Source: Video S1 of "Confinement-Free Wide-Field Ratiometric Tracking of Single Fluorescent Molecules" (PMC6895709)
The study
The authors develop solution wide-field imaging (SWiFi), in which a laser enters the sample slightly below the critical angle and forms a thin oblique light sheet. Fluorescent molecules in solution are imaged without surface tethering or physical confinement. Glycerol can be added to raise viscosity. The method is tested on dyes, labelled DNA, nanodiamonds and protein-DNA complexes.

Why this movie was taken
It belongs to the tests of how small and fast a molecule the method can handle. There are no cells. The sample is the free organic dye Cy3B (NHS ester) in 30% glycerol in water, about 3 times the viscosity of water. It is a single greyscale panel; bright signal is Cy3B fluorescence, and the dye is excited with green light (532 nm on this type of setup). Exposure is 2.5 ms per frame, laser power 500 mW; playback is 1/16 of acquisition speed. No clock is printed. The white bar at lower right is 5 µm.

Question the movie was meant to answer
Can individual small dye molecules moving freely in solution be seen and followed from frame to frame, and what do their images and movements look like?

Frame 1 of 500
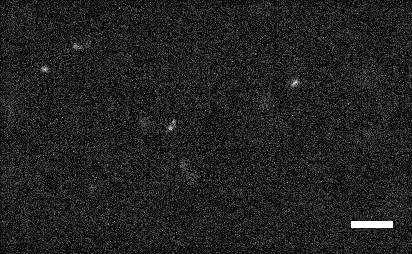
The system is a dilute solution of free Cy3B, a rigid cyanine dye of well under 1 kDa, driven only by thermal collisions with water and glycerol. Its locked backbone blocks the twisting that quenches ordinary Cy3, so each molecule can cycle rapidly between ground and excited states and emit many photons before it bleaches. The oblique light sheet excites only a thin layer, keeping fluorescence from the rest of the solution low. Tripled viscosity should slow the dye to very roughly 130 µm²/s (my estimate from its size), still enough to wander about a micrometre in the plane during one 2.5 ms exposure. The test is whether such a molecule yields enough photons, over a small enough area, to be recognised and followed.

At this moment a few well-separated emitters stand out, consistent with single dyes. One is compact, one is elongated, and one has two lobes about 1 µm apart, probably the time-averaged path of a wandering molecule, although two neighbours could look the same. Fainter patches a couple of micrometres wide are probably molecules out of focus or ones that spread their photons widely. One frame cannot show movement, nor exclude small aggregates or dyes stuck to the glass.

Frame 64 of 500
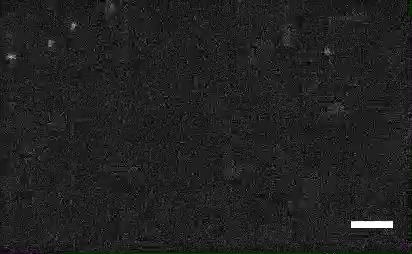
The dye population is turning over as Cy3B molecules diffuse through the lit layer, and individual dyes can be followed from one exposure to the next. Over roughly 150 ms, if each movie frame is one exposure, many stay visible for 20–50 ms: one of the first bright dyes, at upper left, wanders about 5 µm in some 50 ms, sharpening and blurring as it goes. Typical movement is about 0.9 µm per 5 ms, an apparent diffusion coefficient near 50 µm²/s. My estimate of 130 agrees with 378 µm²/s measured elsewhere for Cy3B in buffer, scaled for viscosity (PMC12647137), so these emitters move more slowly than expected; the reason is not visible.

No emitter persists at its starting place, which argues against dyes stuck to the glass. The number visible swings between about four and thirteen as dyes enter and leave; escape, bleaching or dark states could each end a sighting. Bright ones are rare in the lower third, probably because excitation is uneven. Video compression smooths the background, so lower brightness is not evidence of bleaching.

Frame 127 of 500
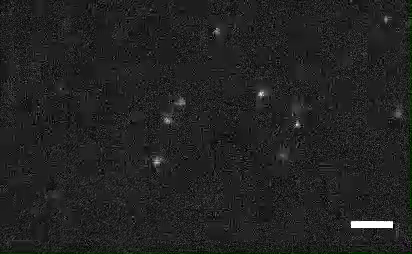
Fresh Cy3B keeps entering the light sheet: the visible count falls to about four near the start of this 160 ms, then rises to about twelve now. The supply therefore shows no sign of running out through bleaching, and the dark solution probably acts as a reservoir.

The clearest dyes form a loose trio near the centre. During the last 30 ms or more, each can be followed through nearly every exposure as it wanders by a few tenths of a micrometre to about 1 µm per step, at times blurring and sharpening again. Their separations change continually, so they move as three neighbours, not as one object. The short net shifts come from paths that double back, as random walks do, and do not require surface contact or chance replacement. Dyes across the field move about 0.9 µm per 5 ms, an apparent 50 µm²/s or so, so the trio is ordinary for this sample, although the whole sample is slower than my estimate. The lower third still shows mainly faint emitters, which supports uneven excitation.

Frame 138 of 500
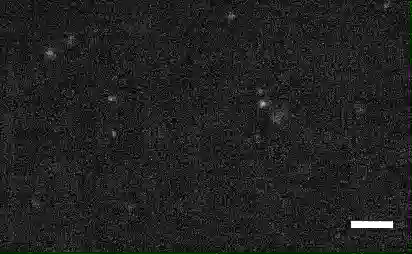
Several Cy3B molecules stay in the light sheet long enough to follow as they diffuse. The central trio, already visible before this interval, now breaks up: its members vanish one after another over about 10 ms, after at least 50–60 ms in view. Left of the trio, a new dye can be followed through nine successive exposures and ends nearly 3 µm from its start.

The molecules typically move about 0.9 µm per 5 ms, with irregular directions, as in free diffusion. The trio therefore behaves like its neighbours and needs no slower species or lasting contact of its own. This is still below the 1.6 µm I estimated for free dye. Frame-to-frame links are fairly safe, since an unrelated dye lies within reach of a given molecule only a few per cent of the time, but identities can still be exchanged inside the trio, where dyes come within about 2 µm.

Right of centre, diffuse patches give way to a compact emitter beside a patch, probably one dye diffusing into focus. Escape from the sheet or bleaching could explain the losses.

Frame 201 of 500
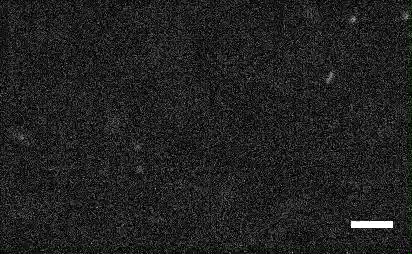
Cy3B keeps exchanging between the light sheet and the dark solution, with no sign of depletion after roughly another 160 ms. The count first surges to fifteen or more within about 15 ms, falls to about three by mid-interval, recovers to about eleven, and is now about five. Compact emitters at times give way to diffuse patches, as expected if dyes drift in and out of focus. The coarser grain now prevents a fair brightness comparison with the previous frame.

Right of centre, an elongated emitter about 1.5 µm long is very probably one dye smeared along its path during the exposure. The same dye was a single compact spot one exposure earlier, and it has been followed for about 30 ms while it drifted, blurred and came back into focus. Its path during this exposure was an unusually long one, because dyes here typically move only 0.6 µm or so between exposures.

Throughout the interval molecules move about 0.9 µm per 5 ms, an apparent 45 µm²/s. At that rate a dye coming back close to an earlier position after a few tens of milliseconds is an ordinary outcome of a random walk and needs no contact with the glass.

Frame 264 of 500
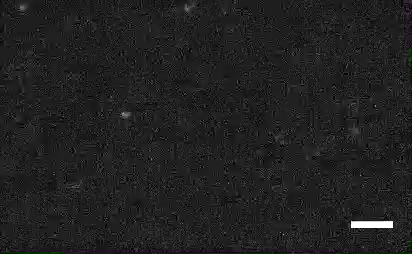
Cy3B remains sparse enough for individual dyes to be distinguished as it exchanges between the light sheet and the dark solution. Over another 160 ms or so, the visible count dips to about three, climbs to about fourteen within some 35 ms, and is now about eight, several of them faint. That swing suits a small random population and again shows no steady loss to bleaching, although compression may hide the faintest dyes.

Midway, right of centre, a bright two-lobed patch reveals two dyes. A single compact emitter is replaced in one exposure by two spots about 1 µm apart, which blur and separate to about 2.5 µm over the next 5 ms. Probably a second dye entered focus beside the first, or two overlapping images became resolvable; one molecule's path could not stay split over successive exposures.

Six to eight random dyes in a field about 50 by 30 µm average some 6–7 µm to their nearest neighbour, whereas molecules here move about 0.6 µm between exposures. Linking consecutive exposures is therefore usually safe, except where dyes meet, as this pair did.

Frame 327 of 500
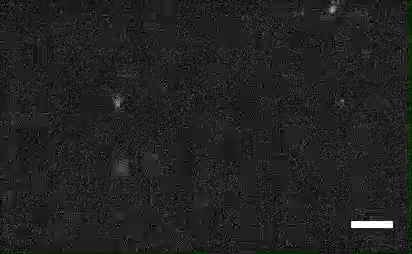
The Cy3B population thins and then surges as dyes exchange with the dark solution: visible molecules fall from about eight to two within roughly 30 ms, climb to about sixteen over the next 70 ms, and are now back to about seven. Swings this wide are still what random entry and exit of a small population would give. Recovery after the low again argues against depletion by bleaching. At the peak, three diffuse patches lie within about 3 µm of one another, where links would be ambiguous.

One upper-left dye shows the life of a molecule in the sheet most clearly. It stays isolated and can be followed through almost every exposure for about 70 ms. It alternates several times between a compact spot and a dim, diffuse patch, as expected for a dye wandering above and below the focal plane, and ends a few micrometres from its start. Its apparent diffusion coefficient is near 50 µm²/s, like that of its neighbours, and replacement at every step is unlikely.

A current emitter stretches to about 2 µm; it has been followed for some 30 ms, so one dye moving or defocusing during the exposure is likely.

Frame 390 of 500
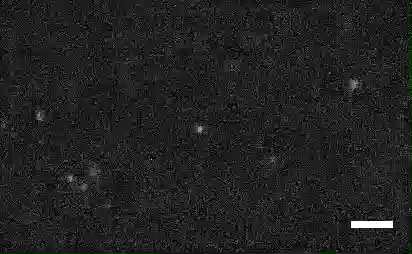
Cy3B is still being resupplied from the dark solution: over roughly 160 ms the visible count rises to about fifteen, drops to about six within some 10 ms, and recovers to about eight, which again argues against depletion by bleaching.

The most informative dye is right of centre, where one molecule can be followed for about 70 ms. It is mostly a compact spot, blurs once into a diffuse patch, appears two-lobed in the next exposure and is compact again soon after, so a two-lobed image here is probably one dye's path. It fades out about 2.6 µm from its start, with an apparent diffusion coefficient near 40 µm²/s, typical of the field.

Further right, an emitter is present for much of the interval, but with gaps of up to about 20 ms, so it may be one dye leaving and re-entering focus or successive dyes. Its similar mobility gives no reason to call it a slower species. At lower left, three dyes now lie 2–3 µm apart, where linking becomes risky. They lie near the lower third, so that region is not unlit, though its bottom part remains nearly empty.

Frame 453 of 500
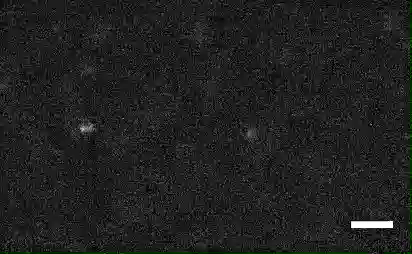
The Cy3B population in the light sheet swells and then thins: about sixteen molecules are visible early, ten or eleven through much of the first 100 ms, then about four or five, and now two clear ones plus a few faint patches. Earlier lows refilled from the dark solution, so a chance dip is likelier than bleaching, but this one has not yet recovered.

The dye at the right can be followed for about 45 ms: it comes into focus from a diffuse patch, wanders about a micrometre and returns, then fades as a diffuse patch. About 10 ms later a compact spot appears within a micrometre of the same place, perhaps the same dye re-entering focus. Its apparent mobility, about 30 µm²/s, lies within the scatter expected for such a short track, so neither a slower species nor surface contact is needed. At upper left another dye can be followed for about 100 ms, unless it was exchanged with a neighbour when it blurred.

The brightest emitter now spans nearly 2 µm. A diffuse patch and a compact spot lay side by side there 5 ms earlier, so two close dyes are likelier than motion blur of one.

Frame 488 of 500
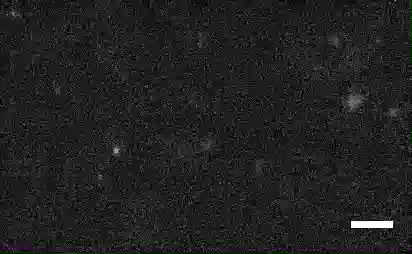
The Cy3B population recovers from its dip, as expected if the dark solution is refilling the light sheet. The visible count climbs to about nine, falls briefly to about three, and is now more than ten including faint patches, which supports chance fluctuation over bleaching.

The broad bright emitter resolves into two dyes. They overlap for about 20 ms, then stand as two spots whose separation grows irregularly from about 1.2 to 3 µm over some 30 ms before both vanish within about 5 ms. Each moves about 0.5–0.6 µm between exposures, like other dyes. For one 15 ms stretch both end displaced about 1.2 µm the same way, but their individual steps are hardly correlated, and the field shows no net drift. Two independent dyes that happened to meet explain this best, without a linked pair or flow.

Above them, one dye is followed for about 50 ms. It alternates between diffuse and compact three times and disappears soon after a compact phase, so it probably moves repeatedly through the focal plane; escape or bleaching could end it. The broad bright patch now at the right is probably a dye out of focus.

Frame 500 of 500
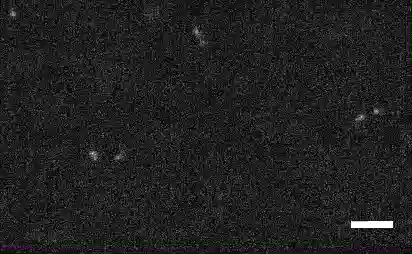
Cy3B molecules continue to diffuse through the light sheet, and several can be followed over about 30 ms. The out-of-focus patch at the right sharpens in a single exposure, remains visible for one more, and is gone by the next, as expected for a dye crossing the focal plane and then escaping or bleaching.

The clearest candidate, at upper centre, goes from diffuse to compact and then to two lobes about 1.5 µm apart, probably one dye's path during an exposure, although two dyes would look similar. Dyes in this interval move about 0.8 µm per 5 ms, an apparent diffusion coefficient near 40 µm²/s. The same mobility recurs throughout the movie, so it belongs to the population and not to one slow species. It is about three times below my estimate for free Cy3B.

At lower left a patch and a spot sharpen and draw apart to about 3 µm, probably two dyes, and a second close pair lies at the right. About seven dyes remain, so there is no lasting depletion. Single dyes can be seen and followed, but identities become uncertain when they blur, leave or meet.

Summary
Free Cy3B diffuses by thermal collisions through a thin light sheet and emits while excited; the unlit solution acts as a reservoir. The movie covers about 1.25 s, if each movie frame is one exposure. At 0 s a few isolated emitters appear, compact, elongated or diffuse. From the first exposures onward many dyes can be followed from frame to frame, commonly for 10–50 ms and a few for about 70–100 ms, alternating between compact spots and diffuse patches as they cross the focal plane. None stays fixed, which argues against lasting attachment to the glass. The visible count fluctuates between about two and twenty, with highs near 0.36 and 0.76 s and lows near 0.43, 0.57 and 0.69 s. The fluctuation is as large as random entry and exit predict, and the first and second halves average nearly the same number, so exchange with the reservoir outpaces any lasting depletion by bleaching.

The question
The movie answers largely yes. Discrete, transient emitters consistent with single Cy3B molecules are visible without tethering (frames 1, 138 and 500) and can be followed between successive exposures, but no single-step bleaching or brightness calibration proves that each is one dye. In focus they form compact spots; motion during exposure can stretch them, as in frame 201, where the same dye is compact just before and after; defocus produces micrometre-wide patches. Steps are irregular, about 0.6 µm per 2.5 ms and 0.9 µm per 5 ms, without net drift, and mean-square movement grows with time, giving an apparent diffusion coefficient of roughly 40–50 µm²/s. Links become ambiguous where dyes meet, as in the pairs before frame 488 and in frame 500.

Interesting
First, the whole population moves about three times more slowly than expected: Cy3B in buffer diffuses at 378 µm²/s elsewhere (PMC12647137), which tripled viscosity would lower to about 126. Confidence in the slower motion is good if the scale and 2.5 ms interval hold; a longer interval would make it slower still. Binding to something larger, higher viscosity or hindrance near the glass, or faster dyes too blurred and dim to detect could explain it; confidence in any one is low. Correlation spectroscopy on the same sample, hydrolysed dye and a glycerol series would separate them.

Second, two dyes met before frame 488, overlapped for about 20 ms and drifted apart, with barely correlated steps. An encounter of independent dyes is likelier than a linked pair, with moderate confidence. Pair-displacement correlations and dilution would test it.

Third, the lower third stays sparse, especially for bright emitters. Uneven excitation is probable, with moderate confidence; local depletion is less likely because small dyes mix quickly. Mapping the beam with a uniform dye solution, then shifting it, should move the sparse zone.

